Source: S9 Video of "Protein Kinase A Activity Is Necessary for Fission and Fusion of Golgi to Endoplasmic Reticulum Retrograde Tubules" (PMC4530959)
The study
The authors ask whether protein kinase A (PKA) activity influences the tubular transport of Golgi proteins back to the endoplasmic reticulum (ER). They use cultured NRK cells (rat kidney fibroblasts) and brefeldin A (BFA), a fungal metabolite already known to send Golgi proteins towards the ER through membrane tubules, with or without PKA inhibitors such as H-89.

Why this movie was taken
It is a washout experiment. A live NRK cell transiently expressing GFP-GRASP55 (a medial-Golgi matrix protein, shown in grey/white) was held at 37°C and treated with 5 µg/ml BFA plus 30 µM H-89; after about 60 min, H-89 was washed out while BFA stayed present. Single panel, fluorescence microscopy, cropped to part of one cell, labelled "H-89 withdrawal". The printed clock (min:s since treatment began) runs from 61:00 to 65:15 over 51 frames, so about 5 s apart (inferred). Scale bar 2 µm.

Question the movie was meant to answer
Once H-89 is removed and BFA remains, what do GFP-GRASP55-labelled membranes, including any tubules, do over the next few minutes?

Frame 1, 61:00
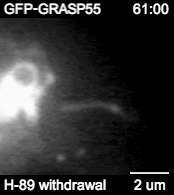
The Golgi of this NRK fibroblast still holds a dense GFP-GRASP55 mass about an hour into brefeldin A, and beside it one thin tubule runs toward the cell edge. GRASP55 is a myristoylated protein on the cytosolic face of medial cisternae, where it helps link Golgi membranes (PMC4701983). Normally, Arf1 recruits COPI coats that bud vesicles and keep cisternae in shape. From other work, BFA blocks Arf1 activation, the coats fall off, and Golgi membrane is drawn out along microtubules into tubules that fuse with the ER. In this study's movie of a cell given BFA alone, the GFP-GRASP55 Golgi is almost gone by about nine and a half minutes.

The surviving Golgi mass therefore suggests that H-89 has been holding this return back, as it does in the study's BFA plus H-89 cell followed to 48 min. The block probably acts through PKA, although H-89 also hits other kinases. Removing it while BFA remains tests whether the block is reversible.

The tubule is about 3 µm long, with a brighter swelling near its outer end. Roughly 0.9 µm without a labelled link separates it from the Golgi, so it is either detached or joined by a neck too faint to see. A ring with a dark centre about 0.9 µm across, on the Golgi's margin, may be a swollen or curled cisterna. One punctum beside it and two farther away are probably fragments. The surrounding haze could be cytosolic, ER-associated or out-of-focus GFP-GRASP55.

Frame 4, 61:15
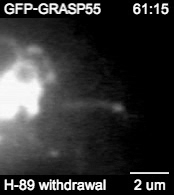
The tubule is not growing yet: over these 15 s its outer end stays in place while its GFP-GRASP55 becomes unevenly distributed. Beads appear at the Golgi-facing end and partway along by 61:05. By 61:15 the middle bead is no longer distinct, the shaft has dimmed and the outer swelling stands out more. Membrane may be shifting into that swelling, which could be held by a microtubule motor or at a contact with the ER. Beading like this is common in thin membrane tubules, where tension and surface forces favour swellings joined by narrow necks.

A slight focus change could explain part of this, since in the same last step the ring blurs, one of the two puncta fades and a short labelled element appears beyond the ring. That element is therefore not clearly a new tubule.

The Golgi body shows no obvious loss, although its saturated signal would hide a small one. Rapid emptying into the ER has not visibly begun.

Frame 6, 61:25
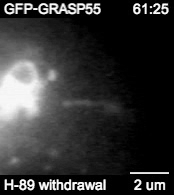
The tubule persists without growing or draining into the ER, while its GFP-GRASP55 signal becomes strongest toward the Golgi instead of at the outer end. The outer swelling fades and spreads by 61:20 and is only a faint patch by 61:25, whereas the Golgi-facing bead and inner shaft stand out again.

Membrane could be flowing back along the tubule, or the swelling could be losing GRASP55 at an ER contact. But a tubule lying at a slope through the focal plane would look much the same. The ring sharpens and the element beyond it vanishes in the same step, as other puncta come and go near the Golgi, so my earlier suggestion that membrane was moving into the swelling is now weaker.

A full fusion with the ER would be expected to empty the shaft too, and it has not. The Golgi keeps its dense body and the ring-shaped cisterna, so 25 s into this sequence H-89 withdrawal has not visibly released bulk Golgi return.

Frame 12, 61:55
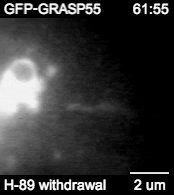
The tubule survives another 30 s as a separate, flexible membrane element, dimming somewhat but neither extending clearly nor collapsing into the ER. Its outer swelling is distinct again by 61:30 and 61:35, then spreads into a faint, broad patch, so the inward membrane flow I suggested earlier was not sustained; reversible redistribution of GFP-GRASP55 or movement through focus fits better.

The tubule's inner end recedes about 0.2 µm from the Golgi, mostly by 61:45, and its shaft becomes slightly wavy by 61:55. Meanwhile the Golgi and tubule shift slightly in opposite directions sideways, so stage drift cannot explain their separation. This favours a detached tubule, or one on a very thin, slack neck, probably held or jostled by microtubules.

The punctum beside the ring moves with the Golgi, perhaps because a faint neck tethers it there. The ring and dense body remain, so bulk return to the ER is still not evident.

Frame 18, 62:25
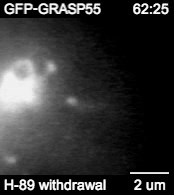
The tubule now loses its extended form, and the GFP-GRASP55 of its inner half gathers into a compact body near its Golgi-facing end. It first goes slack, its inner half bending more strongly at 62:00 and 62:05. Within the next 5 s the long shaft is gone and a punctum remains, carrying about as much signal as the whole inner half did just before. The outer half dims at once and fades further over the next 15 s, leaving a short, faint outward tail on the body at 62:25. Focus shifts at 62:10, but the ring is sharp again by 62:15 to 62:20 without the tubule returning, so focus alone does not explain the loss.

Slackening followed by rounding suggests that the pulling force or outer anchor was lost, perhaps by release from a microtubule motor, letting the membrane recoil. Some outer membrane may instead have been pinched off or have fused with the ER, but the retained body argues against complete emptying. Its centre stays more than 1 µm from the Golgi rather than snapping back, which strengthens the case for detachment.

The dense Golgi body and ring persist, so one tubule's collapse is not yet bulk return.

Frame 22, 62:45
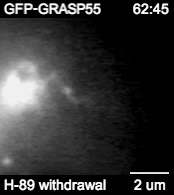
The tubule's collapse proves reversible: the compact body pays its membrane back out into a flexible tubule, now reaching toward the Golgi as well as outward. Its outward tail, already faint at 62:25, becomes clearer at 62:30, and by 62:35 the bright punctum is replaced by a faint, curved strand 2 to 2.5 µm long, as if the same GFP-GRASP55 were spread over more membrane. It then shortens, and a bead reforms by 62:45, about 0.5 µm from its 62:25 position and nearer the Golgi. Renewed pulling by microtubule motors is a plausible cause, with beading returning as tension falls.

In the last step the punctum beside the ring disappears and a faint oblique strand appears between the Golgi's shoulder and the tubule. It may be that punctum stretched out, or a thin neck coming into focus. Either weakens my case for full detachment, though no continuous link is resolved.

The dense Golgi body persists: its membranes are mobile, but bulk return to the ER is still not visible.

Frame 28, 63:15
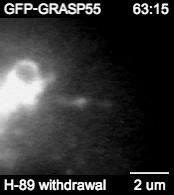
The tubule cycles again from compact to extended, this time ending as a longer, straighter membrane directed toward the cell edge. It first draws in around its bead by 62:50, then sends a branch of membrane toward the Golgi from 62:55, and a second bead forms there by 63:05, in line with the first. In the last 5 s the main bead jumps about 0.5 µm outward and thin arms stretch to both sides, spanning nearly 3 µm, while the Golgi barely shifts. Straightening, with the inner bead smoothing out, is what renewed tension would do, probably from motors pulling along a microtubule, although a focus change in that step may reveal more of the arms.

A short stub now projects from the Golgi's shoulder, roughly where the oblique strand lay, but the tubule has swung away from it. The strand was therefore probably a separate Golgi protrusion, perhaps an emerging tubule, rather than this tubule's neck.

The dense Golgi body and ring remain, so bulk return to the ER is still not visible.

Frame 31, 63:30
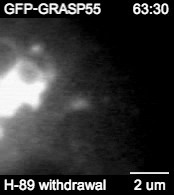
The tubule's re-extension is short-lived: its membrane draws back in from the outer side while the bead hardly moves. Its span falls from nearly 3 µm to about 2 µm by 63:25 as the bead thickens, so GFP-GRASP55 is probably gathering there rather than passing into the ER. This resembles the earlier slackening, probably as motor pull weakens, but it is slower than the abrupt collapse near 62:10.

By 63:30 only a diffuse body remains, but that last step cannot be read as further collapse. The ring's upper rim fades, a punctum and a faint curved membrane appear above the Golgi, and a notch opens in its lower margin, all within 5 s, which points mainly to a change of focal depth. The new plane suggests the Golgi mass is lobed.

The shoulder stub lasts through 63:25, supporting a real Golgi protrusion, but it broadens rather than lengthens into a tubule. The dense body remains without visible bulk return.

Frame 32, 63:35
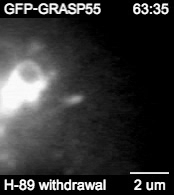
The tubule's membrane survives as a compact, elongated body about 1 µm long, so its diffuse look at 63:30 was mostly a focus effect and not further loss into the ER. The ring's full rim returns in the same step, while the punctum above the Golgi blurs and the lower notch becomes shallower.

Most of the tubule's GFP-GRASP55 sits in this body, which tapers into a faint tail toward the Golgi's lower flank, with a barely detectable trace outward along the same line. That alignment suggests a swelling on a thin tubule still under some tension, probably lying along a microtubule. The tail fades before reaching the Golgi, so a connection remains unproven. The body lies about 0.3 µm from its previous position while the ring barely moves, but refocusing limits how much of that is real motion.

The shoulder stub is also distinct again, with a small bead at its tip, and has not lengthened. The dense Golgi mass persists, with no visible bulk return.

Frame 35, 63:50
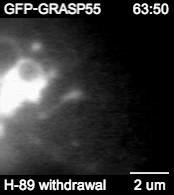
The tubule is paying membrane out again on its Golgi-facing side while its outer end stays nearly in place. Its GFP-GRASP55 body first shortens at 63:40, then by 63:45 draws into a taper that points more steeply past the Golgi's lower flank. By 63:50 a faint strand continues along that line to a small punctum, giving a span of about 2.3 µm, as if a thin neck joined two swellings under tension. A motor pulling inward along a microtubule could do this.

The final step also shifts focus, since the punctum above the Golgi sharpens and the lower notch deepens again, so the strand may have been there already and the body's dimming need not mean loss into the ER. The lengthening taper at 63:45 precedes that shift.

The punctum lies roughly 0.7 µm off the Golgi's visible edge, so the strand seems to run alongside the Golgi rather than into it, and a connection is still unproven. The shoulder stub has not lengthened, and the dense Golgi body shows no visible bulk return.

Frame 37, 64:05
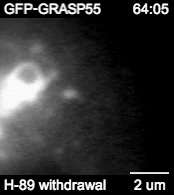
The tubule's membrane gathers up again, ending as a rounded body about 0.7 µm across. Its taper toward the Golgi shortens by 64:00, leaving only a faint curved strand near the lower flank; by 64:05 the strand has become a vague patch, while a faint tail now points outward. This fits loss of inward tension, perhaps as a motor releases. The body still holds its GFP-GRASP55 and has not visibly emptied into the ER.

The Golgi's shoulder stub now reads as a narrow, straight process, roughly 0.8 µm long and continuous with the Golgi at its base. Its tip hardly moves while the ring shifts about 0.2 µm away, so the tip may be anchored, probably on a microtubule or the ER, as the Golgi draws back. That makes an emerging tubule more plausible, but outward growth is not shown.

The punctum above the Golgi blurs and the lower notch flattens, indicating another focus change, so the Golgi's slimmer outline is not good evidence of bulk return.

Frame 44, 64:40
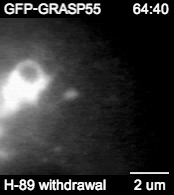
The Golgi appears to take its shoulder process back in instead of growing it into a tubule. The process keeps its length until about 64:15, dims and shortens by 64:25, and has merged into a broad bump by 64:30, leaving only a small point at 64:40. Loss of a motor or anchor at the tip would let membrane tension do this. My suggestion of an anchored, emerging tubule is therefore weaker. The ring stays sharp throughout, but the punctum above the Golgi fades as the lower notch deepens, so a change of depth may contribute.

The detached-looking tubule remnant makes one more brief stretch: it arches to about 1 µm at 64:15, pivots so its inner end points below the Golgi, with a faint tail that way at 64:25, then shortens again. Its centre hardly moves, suggesting weak, intermittent pulling on a tethered body. It keeps much of its GFP-GRASP55, and the dense Golgi persists, so bulk return to the ER is still not visible.

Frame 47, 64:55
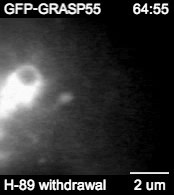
The Golgi finishes absorbing its shoulder process: the small point is still there at 64:45, is blunt by 64:50 and has become a smooth flank by 64:55. This fits membrane tension pulling an unanchored protrusion flat, and makes an emerging tubule less likely still. The ring also looks slightly smaller with a thinner rim, but a small change of depth could do that, so it is not good evidence that the cisterna is losing membrane.

The tubule remnant stays compact, still sending a weak tail toward the Golgi's lower flank. The tail is longest and faintest at 64:45, is mostly gone as the body rounds at 64:50, then returns at a steeper angle, probably from intermittent pulling inward. The body and Golgi shift partly together, leaving the body only about 0.2 µm closer to the ring, so recapture by the Golgi is not shown. The body dims somewhat, through focus, bleaching or slight GFP-GRASP55 loss, but it has not emptied, and the dense Golgi persists without visible bulk return.

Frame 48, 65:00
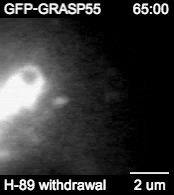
The tubule remnant moves toward the Golgi, its centre shifting about 0.3 µm inward in 5 s while the ring shifts slightly the other way, so stage drift alone cannot explain the approach. The tail that pointed below the Golgi is gone, and the body now lies with its inner end facing the Golgi's flank. The tail may have shortened and drawn the body in, or a microtubule motor may have carried it. A dark gap of roughly 0.4 µm remains, so neither fusion nor a connecting neck is shown.

The body is compact and at least as bright as before, which makes GFP-GRASP55 loss a less likely cause of its dimming at 64:55.

The Golgi looks broader and its ring narrower and blurred, but a punctum below it vanishes and the peripheral haze darkens in the same step, pointing to a focus change and not membrane gain. The dense Golgi persists, without visible bulk return to the ER.

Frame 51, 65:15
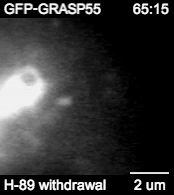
The tubule remnant does not rejoin the Golgi: its centre drifts back outward by about 0.2 µm, undoing much of its last approach, while the ring moves only about 0.1 µm. It rounds up at 65:05, then lengthens to roughly 0.8 µm with no clear tail. The inward move at 65:00 therefore now looks like part of a back-and-forth motion, probably from brief motor pulls or a loose tether, and not recapture. The Golgi's small lower projection smooths out as a nearby punctum fades, which a focus change could explain.

Over these four minutes, one tubule stretches, collapses and re-extends repeatedly, yet a compact remnant keeps much of its GFP-GRASP55 and never shows a continuous link to the Golgi. In the study's BFA plus H-89 cells without washout, some tubules stay in place for many minutes with a visible neck to the Golgi. The gap and free movement here therefore make a severed tubule the likeliest reading, although the cut itself is not seen. The dense Golgi persists, with neither sustained tubule growth nor bulk return to the ER visible. H-89 may reverse slowly. Without frames before washout, this sequence cannot show whether withdrawal triggered the tubule or its movements.

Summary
Brefeldin A blocks Arf1 activation, so COPI coats are lost and, from other work, Golgi membrane is pulled along microtubules into tubules that fuse with the ER. In this study's cell given BFA alone, the GFP-GRASP55 Golgi is almost gone by about nine and a half minutes. After an hour with H-89 as well, this cell still has a dense labelled Golgi, so return was probably held back by H-89, perhaps through PKA.

At 61:00 a roughly 3 µm tubule lies beside the Golgi, with no resolved connection. It slackens by 62:05, and by 62:10 its inner half has rounded into a compact body while its outer half fades. That body re-extends at 62:35 and again at 63:15, to nearly 3 µm, then shortens. It spans about 2.3 µm at 63:50, and smaller tails come and go until 64:55, probably from intermittent motor pulling and membrane recoil. A Golgi shoulder process, clearest at 64:05, is apparently absorbed by 64:55. At 65:15 the remnant, about 0.8 µm long, is still separate and the Golgi is still dense. Saturation, apparent rescaling of contrast and cropping of the Golgi could hide modest loss. Its outline shrinks by 64:55 but enlarges again at 65:00 with a focus change, so that is not emptying.

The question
The movie answers partly. After H-89 withdrawal with BFA present, a labelled tubule (61:00) becomes a short, mobile element that looks separate from the Golgi (62:25, 64:40, 65:15), with temporary re-extension in between (62:35, 63:15). Tubule fission is the likeliest reading. In the study's BFA plus H-89 cells without washout, some tubules persist for roughly 10 to 28 minutes, with a neck to the Golgi visible in many frames. The study also calls the free elements in its H-89 re-addition movie cut tubules. But no cut is seen here: the gap already exists at 61:00, and a neck could be too faint or out of focus, as one sometimes is in those controls. Loss of outer tubule membrane by fusion with the ER is also possible, but the remnant never visibly empties and there is no ER marker. No bulk Golgi return is evident by 65:15. One cell without pre-washout frames cannot show that withdrawal caused these changes.

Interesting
1. The remnant switches between compact and stretched forms (62:25, 62:35, 63:15). Intermittent motor pulling against membrane tension could explain this. I am fairly confident of the shape changes, less of the cause. Imaging with labelled microtubules, then nocodazole or kinesin and dynein inhibition, would test it.

2. The remnant keeps much of its GFP-GRASP55 while lying apart from the Golgi for minutes. It could be a severed carrier waiting to fuse, or a swelling on an invisible neck. Detachment is likely but unproven. From other work, a BFA metabolite can lock the fission protein BARS in an inactive form (PMC4945875), so which fission machinery would cut a tubule here is open. Photobleaching the Golgi or remnant alone, with a membrane and an ER marker in fast volume imaging from before washout, would reveal exchange, a neck, the cut or ER fusion.

3. The Golgi's ring-shaped element persists, but its dark centre changes from about 0.85 µm to 0.65 µm around 62:30 to 63:10, returns to about 0.85 µm, and is 0.65 µm again at 65:15. It could be a swollen or curled cisterna changing shape, but the reversals accompany focus changes, so a different optical section is more likely. Persistence is clear; real narrowing is not. Volume imaging and correlative electron microscopy, with and without H-89, would test this.

